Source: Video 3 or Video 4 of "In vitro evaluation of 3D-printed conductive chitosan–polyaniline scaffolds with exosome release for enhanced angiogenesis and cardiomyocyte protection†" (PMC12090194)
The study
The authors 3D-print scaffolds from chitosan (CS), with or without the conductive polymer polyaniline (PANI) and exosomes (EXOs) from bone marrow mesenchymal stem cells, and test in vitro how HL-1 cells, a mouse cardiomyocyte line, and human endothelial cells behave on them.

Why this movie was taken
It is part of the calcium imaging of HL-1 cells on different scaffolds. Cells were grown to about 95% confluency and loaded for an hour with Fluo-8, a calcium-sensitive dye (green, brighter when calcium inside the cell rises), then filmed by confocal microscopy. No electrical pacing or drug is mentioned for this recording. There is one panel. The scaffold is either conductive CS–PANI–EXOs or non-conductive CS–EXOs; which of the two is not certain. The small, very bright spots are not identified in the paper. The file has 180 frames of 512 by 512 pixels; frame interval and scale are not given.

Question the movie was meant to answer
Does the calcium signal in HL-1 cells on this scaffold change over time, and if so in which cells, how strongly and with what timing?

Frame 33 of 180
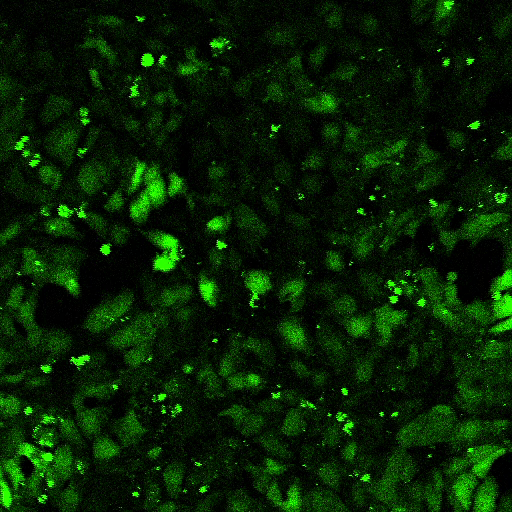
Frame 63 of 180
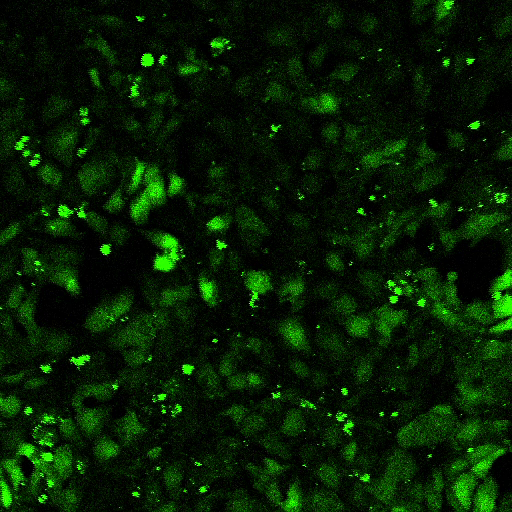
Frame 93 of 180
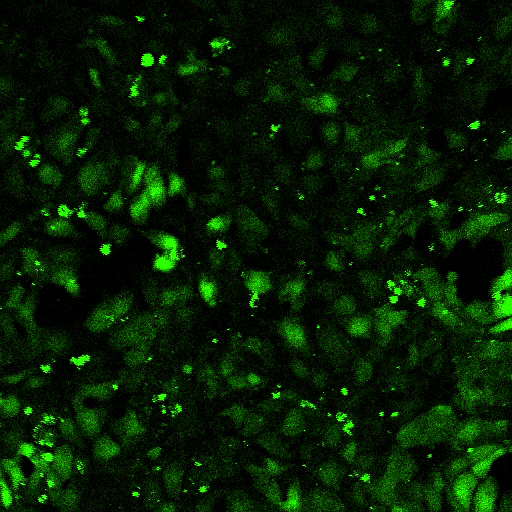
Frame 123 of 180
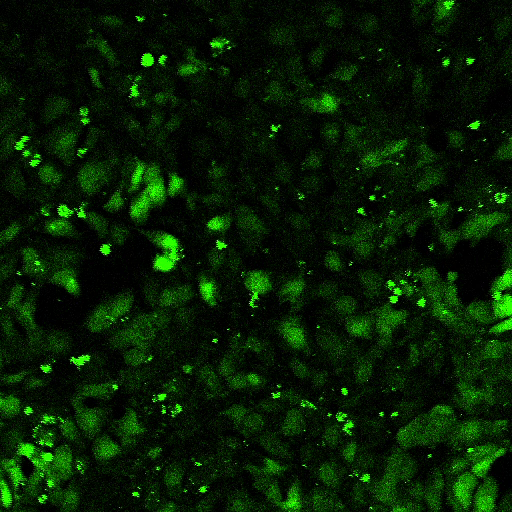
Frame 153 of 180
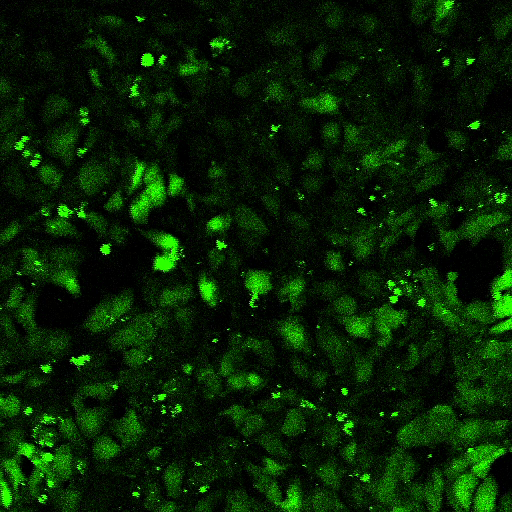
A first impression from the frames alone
A single small body flares three times on its own slow timescale inside a rhythmically firing sheet. Seen: it brightens within one frame at frames 8, 60 and 141, reaching saturation. It then stays bright through several lows of the sheet and fades over about 10-20 frames without moving. The onsets are 52 and 81 frames apart, and it ignores the beats between. Inference: a poorly coupled cell, cell fragment or bleb has its own slow, all-or-none calcium release, for example IP3-driven release or transient membrane leak followed by recovery. Return to a similar dim level after each flare argues against simple lysis and against passing debris.

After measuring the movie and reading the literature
One small body flares slowly amid beating cells
In a sheet of lab-grown heart cells that flashes with calcium every one to two seconds, one small rounded body out of 91 bright bodies ignores the beat and instead lights up three times for about 4 to 7 seconds, and we cannot tell from the film why.

First, what could not be tested: there is no viability dye, membrane dye, depth series or drug here, so the cause of the flares is open. One test came out partly against a simple reading. If the body only brightened, its flare images should equal its resting image scaled up and clipped. That predicts the size of flares 1 and 2, but leaves about 40% of the pixel change unexplained; flare 3 leaves half, and its footprint is larger and reaches lower. Some change of shape or depth is therefore possible.

What is seen is firm. A small rounded body brightens at frames 8, 60 and 141, saturates, stays above half-height for 16, 16 and 9 frames, and returns each time to a similar level. Its centroid holds within about 0.4 pixel and nearby debris stays level, so this is not a field-wide jump. Its trace has no correlation with the sheet (0.01); the faint beat on it between flares is no larger than the empty ring's. Two of three onsets have a 2-3 frame foot, so 'within one frame' holds strictly only for the third. All-or-none cannot be judged, because the peaks are clipped.

It is rare. Of 91 compact bright bodies in this film only this one flares, and 0 of 49 in the other calcium film. I had first grouped it with three other sites; a further test does not support that. One follows the sheet (0.72). Two are irregular cells whose rises last 1-3 frames, far shorter. The nearest parallel is one full-sized cell in the other film with a single plateau of about 10 frames, but it beats with the sheet before it (amplitude 51-63) and more weakly after (28-46). It shows that a long plateau in one cell is possible here, not that bodies of this kind recur.

The paper does not mention it. Fig. 5b's CS-PANI-EXOs trace matches this film's field average over frames 1-80, 21 of 21 peaks at 0.438 s per frame; that identifies the scaffold and makes the flares about 4-7 s long, starting about 23 and 35 s apart. Figs 4 and 6 do not identify the body.

Spontaneous slow calcium oscillations are known in cardiac stem cells, and HL-1 cultures are known to be mixed. I think a real calcium rise in a small non-beating cell or cell piece most likely (about 65%), with membrane leak or blebbing (20%) and movement in depth (10%) as rivals. One example, no mechanism: a minor new case of a known kind.

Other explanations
1) Transient membrane leak or shape change (blebbing) in a stressed rounded cell, with recovery: fits rounded shape, bright rest level and the larger third footprint; three returns to a similar level argue against lysis; about 20%. 2) Particle or body moving in z: centroid fixed and plateau repeated argue against; incomplete fit to pure scaling and the altered third footprint argue for; about 10%. 3) Field-wide focus, gain or splice: excluded, debris and other cells do not step. 4) Fused sheet beats: excluded for the body (correlation 0.01). 5) Signal from a cell beneath: no neighbour shows a matching plateau; under 5%. 6) Coupling with the cell at x293,y71, which is high at frames 60-62 and 144-146: two coincidences, but its events at 23 and 103-104 start no body flare and flare 1 has no match there; not supported.

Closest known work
Nearest opened: PMC7646077 (read in part): human cardiac stem cells have spontaneous slow calcium oscillations, durations about 40-90 s at 0.3-0.75 per minute, dependent on IP3 stores and NCX. Same: slow, repeated, spontaneous. Different: longer events, another cell type, no beating sheet, no small body. PMC3938655 (in part): HL-1 is functionally mixed and a non-contracting clone has slower transients, but still under a second. PMC7771078 (in part): sustained calcium and lost beats in myocytes near a laser-killed cell, recovering; evoked by injury. PMC8802108 (in part): HL-1 calcium sparks under aminophylline. PMC4710702 (in part): iPSC-cardiomyocyte synchrony; passages seen do not describe this. PMC6927941 and PMC3893197 not opened, abstracts only: slow mGluR5-IP3 oscillations in striatum. What is left as new: one example of a small body in a beating HL-1 sheet with 4-7 s repeats.

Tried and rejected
My earlier claim of a class with at least three further sites is withdrawn. Region x32,y496 is rejected: correlation with the sheet 0.72, and two of its four events (15, 38) follow long sheet pauses. Cells x293,y71 (4 events) and x124,y84 (4 events) have correlation 0.23 and 0.20, but stay above half-height only 1-3 frames, against 8-16 for the body, so they are brief irregular cells, not the same phenomenon. In s001, sites at x364,y488 and x344,y452 show one weak slow change each, 20 grey levels or less; not counted. The regression scan missed the s001 cell found by a check, so it undercounts. Phase locking, own beat between flares, and coupling to x293,y71: not supported. Comparison between scaffolds: one field each, not testable. s001 neighbours: three sites level during the plateau, a fourth (x203,y511) lower, 174 against 185-189. The last literature search was refused, so a closer paper may exist.

